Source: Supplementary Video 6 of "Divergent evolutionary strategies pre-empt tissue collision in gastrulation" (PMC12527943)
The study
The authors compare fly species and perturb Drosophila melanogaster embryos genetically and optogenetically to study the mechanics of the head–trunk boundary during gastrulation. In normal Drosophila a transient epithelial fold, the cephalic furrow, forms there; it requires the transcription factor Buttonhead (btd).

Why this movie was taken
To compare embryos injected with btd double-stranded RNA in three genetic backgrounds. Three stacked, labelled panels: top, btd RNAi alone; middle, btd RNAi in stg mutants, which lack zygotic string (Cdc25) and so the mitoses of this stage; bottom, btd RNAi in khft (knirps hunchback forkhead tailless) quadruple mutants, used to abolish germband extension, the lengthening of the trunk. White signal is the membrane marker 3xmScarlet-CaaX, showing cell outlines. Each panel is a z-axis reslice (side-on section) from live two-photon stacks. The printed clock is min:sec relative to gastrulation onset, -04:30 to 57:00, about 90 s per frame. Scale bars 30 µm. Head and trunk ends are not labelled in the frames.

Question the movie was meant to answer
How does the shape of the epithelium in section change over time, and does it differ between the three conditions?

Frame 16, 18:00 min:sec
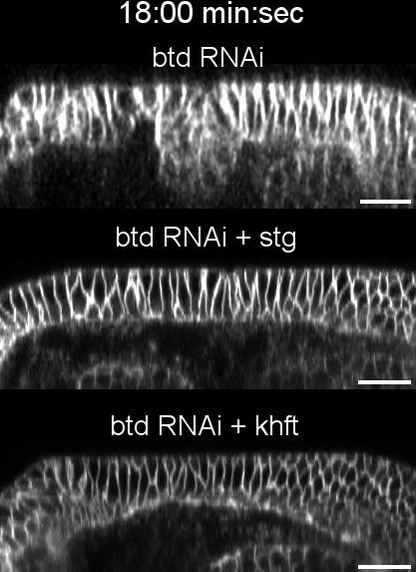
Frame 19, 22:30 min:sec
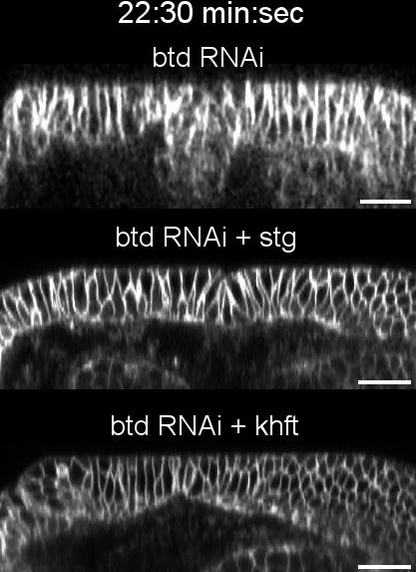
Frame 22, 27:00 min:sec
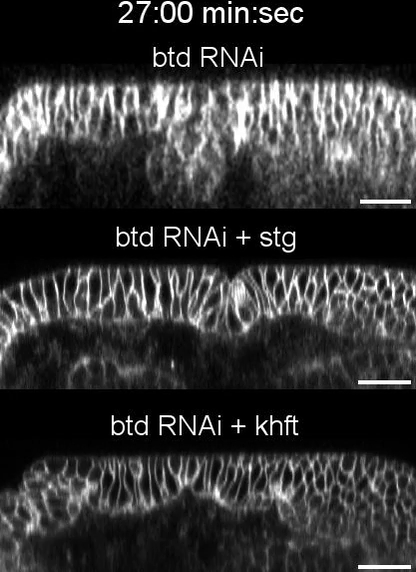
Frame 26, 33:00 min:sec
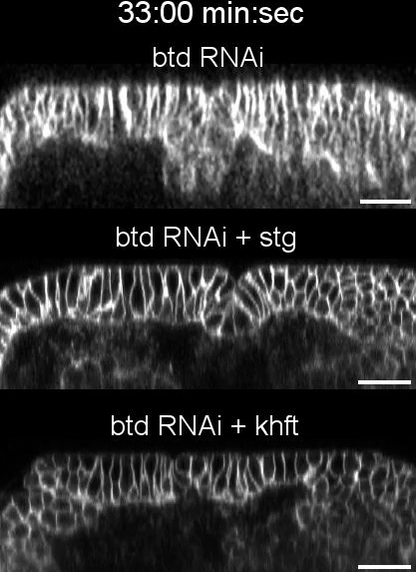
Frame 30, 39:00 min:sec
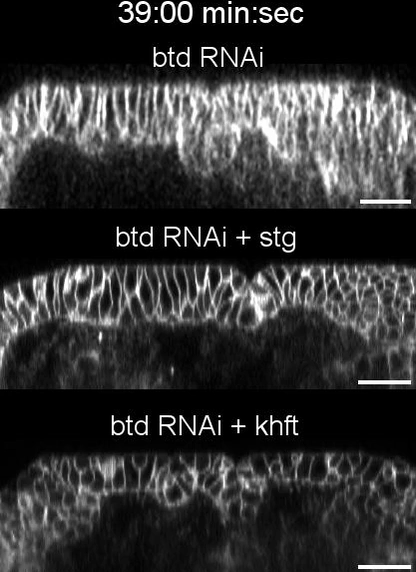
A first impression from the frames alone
A full-thickness, reversible buckle forms without zygotic Cdc25-driven divisions and without cell shortening. Seen: a dimple at 16:30 becomes a V of about 9 µm by 31:30. The tissue from the floor of the V to the basal border stays near 31 µm, cells fan basally, and the sheet is flat again by about 46:30. Known: zygotic string drives the divisions of this stage, and the notes cite a parallel study with no ectopic folds in btd–stg double mutants. Inference: trunk load alone may be enough for a weak buckle, and a surface-view count could miss one this shallow.

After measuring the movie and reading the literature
Weak late fold without cell division, already reported
In one fly embryo treated to remove the head furrow and lacking the normal cell divisions, a shallow fold at the head–trunk boundary appears late and then flattens, which the authors already describe as one of two outcomes and plot for depth, duration and timing.

The cephalic furrow normally takes up tissue where the fly head meets the trunk. Without it, the dividing head and lengthening trunk collide and the sheet buckles. Can a buckle form when the head does not divide? In the one embryo shown in section, yes; why it forms was not tested, and cannot be from these movies.

What is seen: in the btd RNAi + stg panel the surface is flat, within about 1.3 µm, until 15:00, is 1.7 µm deep at 16:30, peaks at 7-9 µm at 31:30-33:00 and returns to noise at 46:30. The lower border bulges about 9-10 µm beneath the cleft while cells fan out basally, so near its peak this is a full-thickness bend.

What failed: 'without cell shortening' did not survive checking. At onset the site is about 2-3 µm thinner than its flanks by two of three edge methods (not 25), the column is thinner again during unfolding, and tips of the central cells cannot be followed. Only the surface flattens; the lower border stays tilted.

A matching line is arrowed in the surface movie of this genotype, so the worry that a surface view would miss it is not supported in 1 of 1 movie. That movie may show the same embryo. Head cells there show almost no mitotic enlargement (0-1 large cells of 109-133, against 27 of 83 in btd RNAi alone), although large cells do become commoner in the boundary strip (1/183 to 22/140) and head counts drift up late. I read those as stretching and crowding, without a mitotic marker.

None of this is new. The paper reports late, shallow, less persistent buckling in 7 of 12 embryos and none in 5 of 12. It plots depth and persistence, shows a near-identical section and plots onset. Measured their way, this fold is 40-44 µm, on the class I median. The caption 'suppressed' and the flat 18 min panel in Fig. 3 make it look unreported.

The nearest other paper, the companion study, found ectopic folds suppressed in btd–stg double mutants and concluded that neither mitoses nor germ band alone suffice. A referee raised the conflict; the authors offered incomplete knockdown, genetic background or imaging, and could not resolve it. My inference is residual trunk-driven compression (about 55%), with partial btd activity a serious rival (about 35%). What remains new is only this embryo's time course.

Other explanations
1. Incomplete btd knockdown leaving a weak, delayed true furrow; about 35%. For: the authors told referees that knockdown severity varies and named incomplete knockdown as one explanation of the discrepancy; the line lies where the furrow would be; two classes in one genotype; the cleft site is about 2-3 µm thinner than its flanks at onset by two of three edge methods (31 against 25). Against: two classes persisted at about tenfold more dsRNA, and dsRNA alone matched btdAX; onset is about 15 min late. Not excluded.
2. Strain background or imaging differences between the two studies; about 10%. Named by the authors; untestable here.
3. Residual mitosis at the cleft as the cause; below 5%. Against it: head large-cell fraction 0-1 cells, no rounded pairs seen. For it: the boundary-strip rise in large cells and bright cleft patches in frames 22 and 30, which last single frames.
4. Reslice, drift or focus artefact; below 2%: it grows and declines over about 20 frames with a basal bulge and a matching surface line.
5. 'A surface-view count could miss it': not supported in 1 of 1 surface movie, where it is visible and arrowed. Untested for the companion study.

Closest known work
Nearest: PMC12527943, the source (opened): same phenotype and movie, quantified. Left as new: only the time course of dimple depth, the column thickness and the flattening time of this one embryo.
PMC12527948, companion study (opened; figures not viewable here): btd–stg double mutants have ectopic folds suppressed; concludes neither mitotic domains nor germ band alone can induce them. Differs: genetic nulls, no late fold. Its table lists ectopic folds in 3 of 13 stg homozygotes that do form a cephalic furrow, and its simulations allow single-source folding in softer sheets.
PMC9187723 (title and abstract only): embryo-scale buckling, different tissue.

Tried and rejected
A single top-hat surface detector for all panels gave spurious 8-18 µm hits in all three; replaced by panel-specific thresholds. Three basal-edge methods disagree by 2-4 µm and each jumps inside the fan in some frames; they disagree on whether the site is thinner at onset, so the claim of no shortening was withdrawn. The first mitosis test used one box and showed the stg head count rising from 124 to 147; it was repeated with more boxes and controls, where the boundary strip did show more large cells. Watershed counts are approximate; the two movies were not proved to show the same embryo. One folder guess failed.

